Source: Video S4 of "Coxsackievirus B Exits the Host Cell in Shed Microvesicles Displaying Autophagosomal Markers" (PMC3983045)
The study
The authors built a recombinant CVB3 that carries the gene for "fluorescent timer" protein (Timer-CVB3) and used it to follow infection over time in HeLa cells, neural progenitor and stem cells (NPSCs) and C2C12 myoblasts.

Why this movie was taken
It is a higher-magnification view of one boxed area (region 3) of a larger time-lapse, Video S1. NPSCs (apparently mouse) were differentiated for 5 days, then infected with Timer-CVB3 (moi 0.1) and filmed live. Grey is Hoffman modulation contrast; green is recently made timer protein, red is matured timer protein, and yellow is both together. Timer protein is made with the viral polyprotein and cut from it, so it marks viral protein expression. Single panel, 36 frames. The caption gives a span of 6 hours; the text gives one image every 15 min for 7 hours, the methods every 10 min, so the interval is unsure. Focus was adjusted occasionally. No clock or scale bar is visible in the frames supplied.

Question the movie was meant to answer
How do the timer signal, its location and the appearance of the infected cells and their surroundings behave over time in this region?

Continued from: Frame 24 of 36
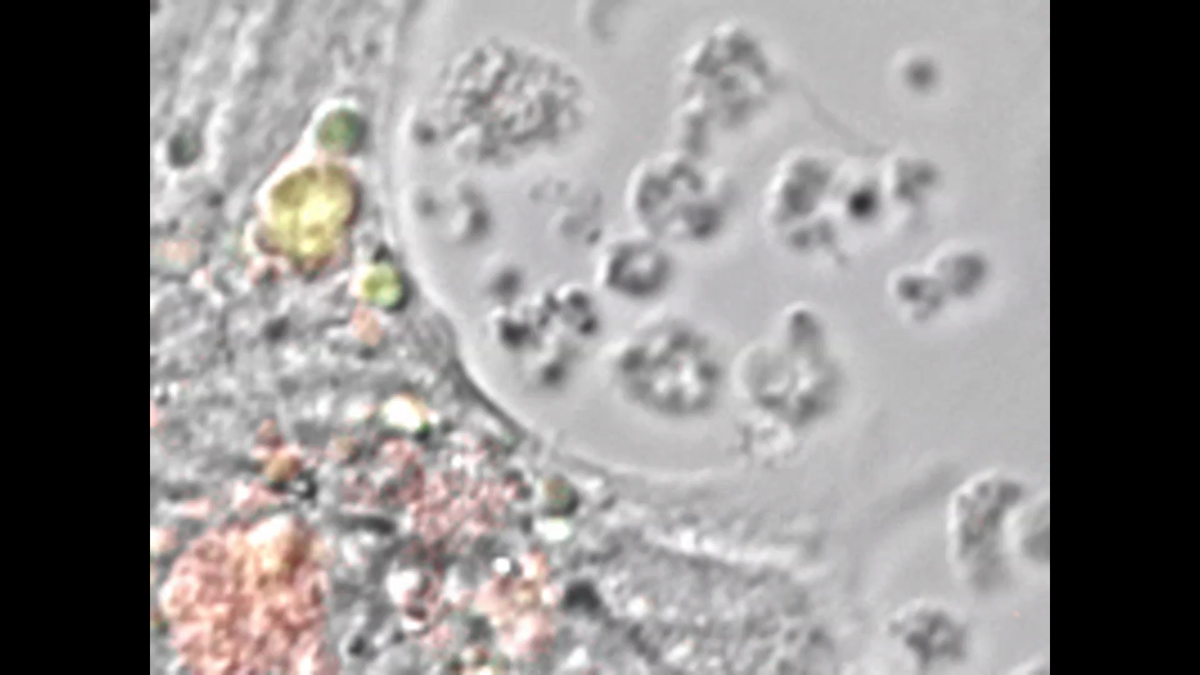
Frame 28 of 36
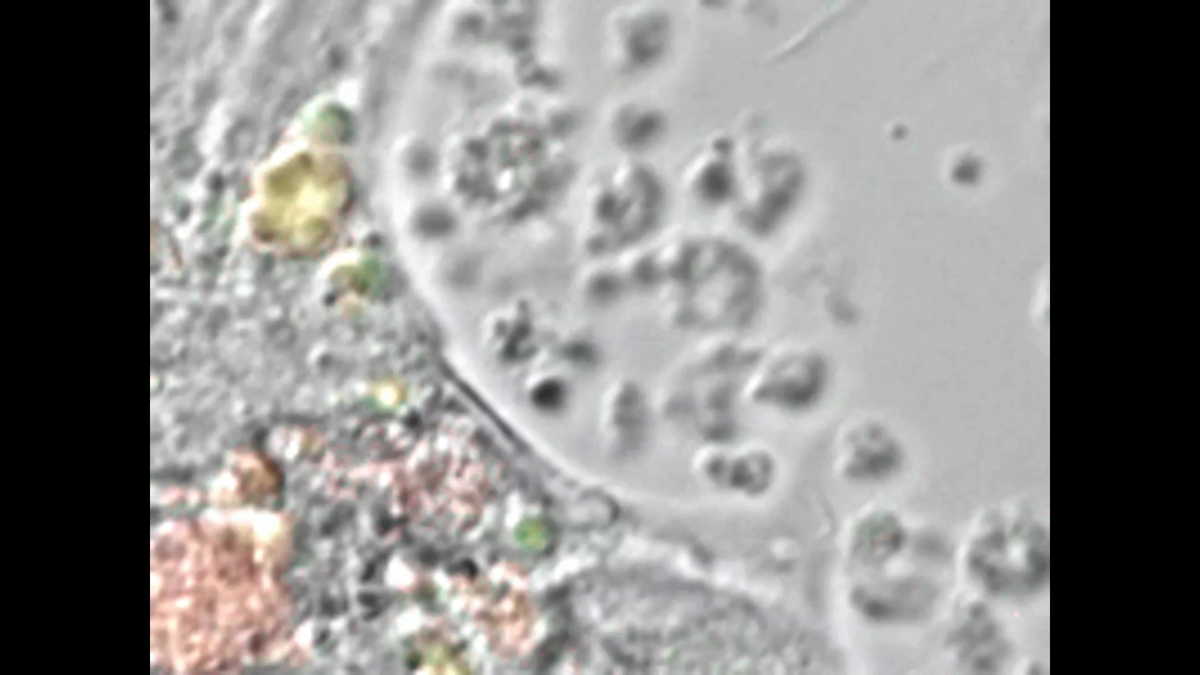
The infected cells mostly keep their aged viral protein. A second free object with matured-type signal and no visible recent protein lies on the open substrate in a single frame, overlapping a small dark body, and is then gone. It was probably a drifting vesicle, dead-cell fragment or autofluorescent debris, like others floating through the wider culture since the start. Its origin is unseen, so it does not show release from these cells, and nothing shows whether it carries virus.

The rounded body's lobes smooth out and return while its timer stays mixed, so focus or shifting blebs explain them better than progressive swelling or fragmentation. At the lower margin, the dimmed globule regains compact recent timer, so its dimming was probably focus, not protein loss. The deep body keeps its matured timer but is carried inward, away from the margin, by about a fifth of its width, while the rounded body moves less; the cluster as a whole is probably contracting.

The flat cells' lower margin draws back gradually, leaving a small loop at its edge, perhaps a fold or bleb, and the thin tongue between the gap and the neighbouring bay narrows. Timer-negative debris keeps drifting and collecting along the free margin, without visible engulfment.

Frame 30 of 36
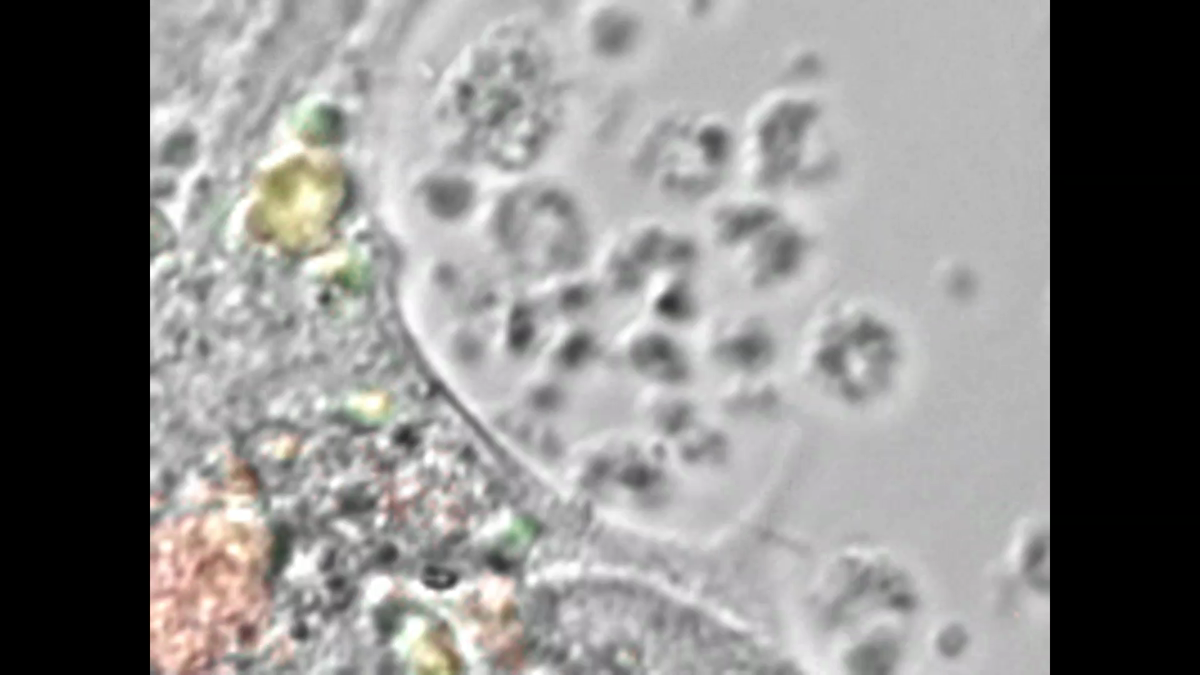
The flat cells are losing the last thin tongue of membrane that has separated the open gap from the smaller neighbouring bay. The tongue first shows as a faint, ruffled strip, then as a short, sharply curved rim beside the debris with a spike on its outer side. Since the sheet was already there and the bay has been closing in on it, the rim is probably the edge of a thinning, retracting sheet rather than a new lamella, and the spike a retraction fibre; a focus change may have made the rim clearer. The small loop seen at this margin is gone after one step, so it was a brief bleb or fold, or passing debris.

The infected cells show no visible release. The rounded body keeps its mixed timer, its lobes and its attached globule. Matured timer in the granular patch weakens sharply in the last step, and the nearby margin globule brightens, then blurs, which fits focus better than protein loss or renewed translation.

Timer-negative debris rearranges completely between frames and collects in the pocket along the margin. It is therefore loose and drifting, with no visible engulfment despite the rim nearby.

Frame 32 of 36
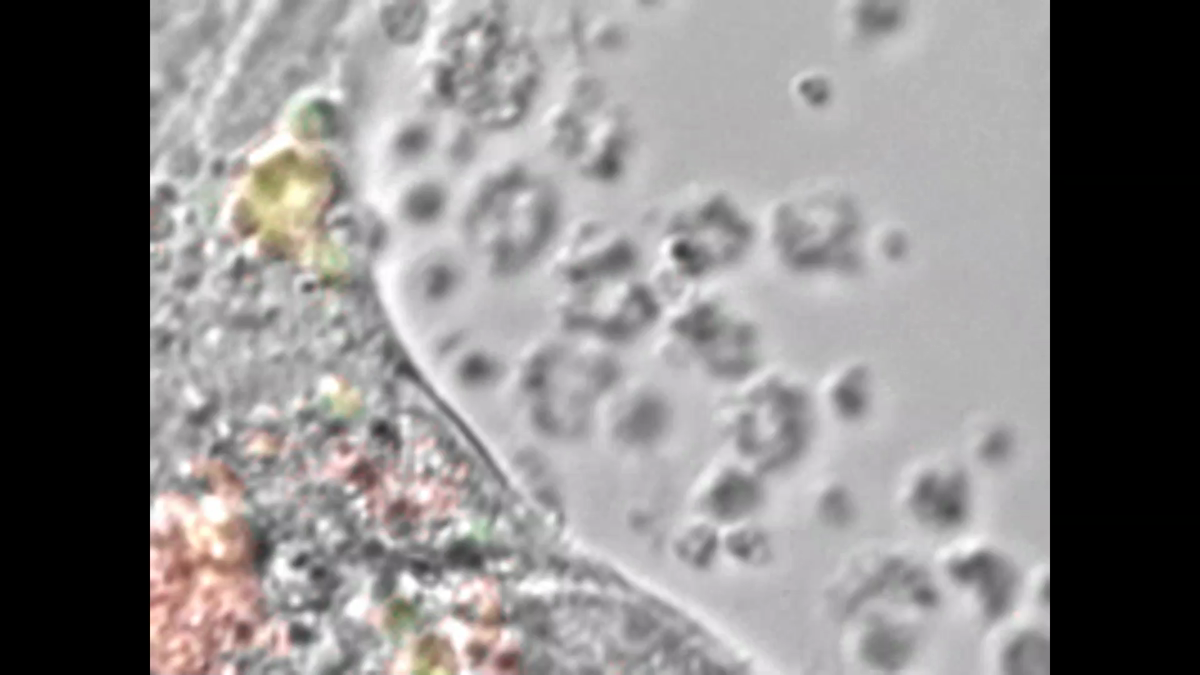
The flat cells' thin tongue gives way. The curved rim and its spike are gone after one step, so the open gap and the neighbouring bay join, and by the next step the lower edge is a smooth, taut line. In about ten minutes a sheet that had narrowed throughout the movie has withdrawn or detached, probably as contractile tension overcame its remaining adhesion; the joined outline shows a real loss of spread area, not only defocus. The upper edge also draws back slightly, and the rounded infected body shifts inward with it, as before, keeping its upper globule.

That body stays mixed in timer while its outline becomes more angular and its lower globule overlaps its base. Matured timer returns in the granular patch, so its earlier weakening was not protein loss. The lower-margin globule's recent timer fades over both steps, but it has faded and recovered before.

More granular debris spreads across the substrate without timer, so dead material accumulates with no visible viral protein transfer.

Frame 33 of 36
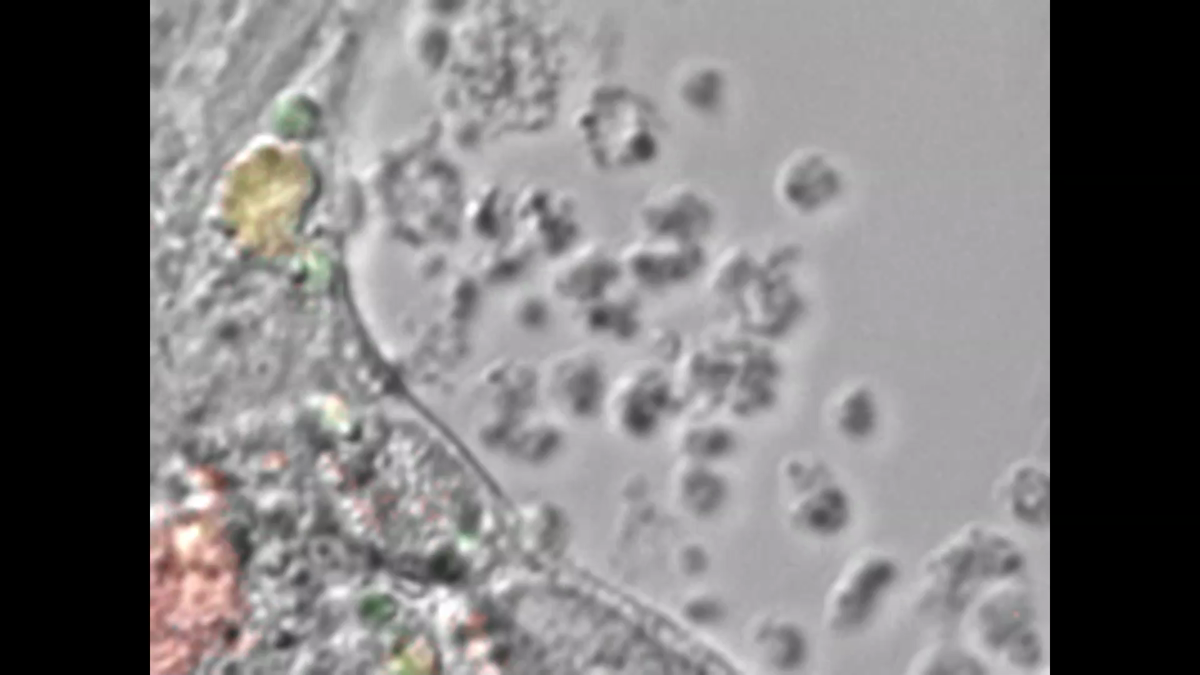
The flat cells are under tension at their free edge. Above a dark node on the margin, their border draws in to a deeper concave arc, while the node moves inward less than half as far and the edge below it stays a straight, taut line. In other adherent cells, contractile actomyosin pulls free edges into arcs between adhesions, so the node is possibly an anchor point that is already yielding. The rounded infected body shifts inward with this edge, still apparently attached.

That body looks rounder and smoother, and both its recent and its matured signal drop slightly. Brightness and sharpness fall together across the view in this step, and other timer-bearing cells shift alike, so its appearance reports focus or illumination rather than slowed synthesis. Its lower globule is distinct again and rich in recent timer, so it had only overlapped the body.

Matured timer in the granular patch breaks up into sparse specks, within its earlier fluctuations, while the deep body keeps most of its signal. The drifting debris still carries no convincing timer, so there is no visible release.

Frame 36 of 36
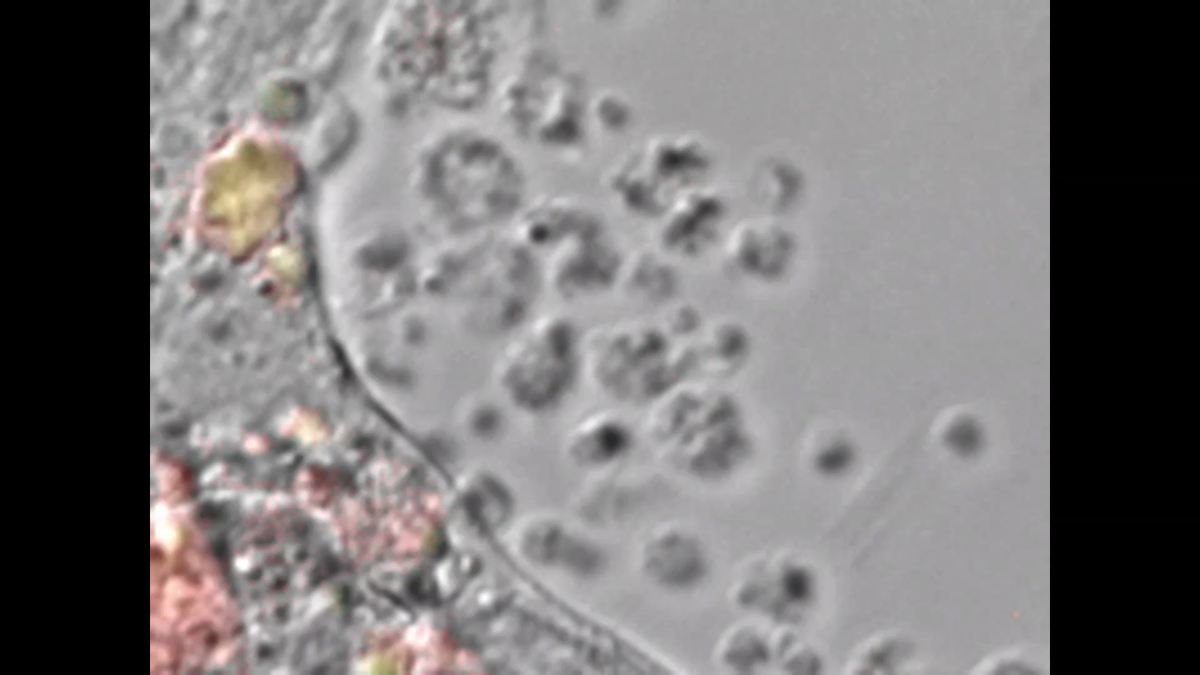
The flat cells keep contracting, and their whole free edge now gives way together. The dark node moves inward at least as far as the border around it, and the taut line below joins one smooth arc, so the node slipped or was weaker than the anchor I proposed. The rounded infected body and both globules move with the edge, still attached.

Their viral protein looks older at the end: the rounded body's matured-timer rim stands out more around its mixed core, its globules lose their new-timer dominance, and the granular patch regains strong matured signal. All timer-bearing cells in the wider view swing the same way in this step, so most of the change is channel balance or focus. The lasting part is that the rounded body holds about half the recent-timer signal it began with and a similar matured signal, which fits slowed synthesis but could also include bleaching.

A small timer-negative body beside the rounded one stays against the edge and rounds up, perhaps a bleb or stuck debris. Other debris still drifts. The movie ends without visible lysis of the rounded body, clear transfer of timer, or a convincing new infection.

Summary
CVB3 makes its host cells translate its RNA into a polyprotein, from which timer is cut; signal balance roughly dates that protein. About 10 min per frame fits the stated span, so these times are approximate. At the start, rounded, granular bodies, probably infected cells, already held new and matured timer. By 1.3 h (frame 9) the deep body was mostly matured, while the rounded body near the margin kept a recent core within an older rim. By 2.5–2.8 h (frames 16–18) that body held an even mix, and it ended with about half its initial recent signal but a similar matured signal. Recent timer fell across the wider culture without a matching rise in matured timer, so bleaching may add to slowed synthesis; single-frame swings were shared by all timer cells and are imaging effects. The flat cells, largely without timer, drew back early, paused, and lost a thin tongue between two bays at about 5 h (frames 30–31), leaving one smooth arc. The infected bodies were carried inward too. Landmarks elsewhere moved sideways far less, so this is retraction, not stage drift. Debris without timer gathered alongside.

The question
Partly answered. Timer stayed in discrete bodies, globules and granular patches, and its balance moved overall toward matured protein as recent signal fell (frames 1, 9, 18, 36). The granular patch beside the deep body carried matured timer from the start and is not a new infection. The rounded body stayed compact, sometimes lobed, with attached globules and no visible lysis. The flat cells retracted without a general timer rise, and debris accumulated outside them (frames 18–36). In other work, CVB is released without lysis in infectious vesicles derived from autophagosomes or mitophagosomes (PMC9469980). The globules' form is compatible with vesicles, blebs or cell fragments, but the movie does not show them forming, leaving or entering another cell. Free objects with only matured-type signal drifted past (frames 8–10 and 25), as they did across the wider culture from the start, with unseen origin and perhaps autofluorescent. Release, infectious content and transfer therefore remain unanswered; changing focus and timer reporting only protein limit the reading.

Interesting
1. The globule above the rounded body lost most of its recent timer (frames 4–36) without gaining matured timer, so it faded rather than aged. Bleaching, leakage or slow protein loss could do this. Moderate confidence in the fading, low in its cause; calibrated two-channel z-stacks and an unilluminated control field would separate them.

2. The rounded body's rim was relatively richer in matured timer than its core in most frames after the first, although the difference was nearly lost in a few, such as 11 and 25. Older protein might be sorted into peripheral compartments, or blebs might surround the core. Low confidence, because focus or channel offset could produce a rim; confocal imaging with LC3 and LAMP1 markers would help.

3. Debris lacked timer although it gathered beside infected cells, and it also increased over empty substrate elsewhere in the wider view. It could be uninfected bystanders that died, or infected cells that lost timer on lysis. High confidence in the accumulation, low in its cause. A mock-infected control, a death dye and VP1 or viral RNA staining would separate these.

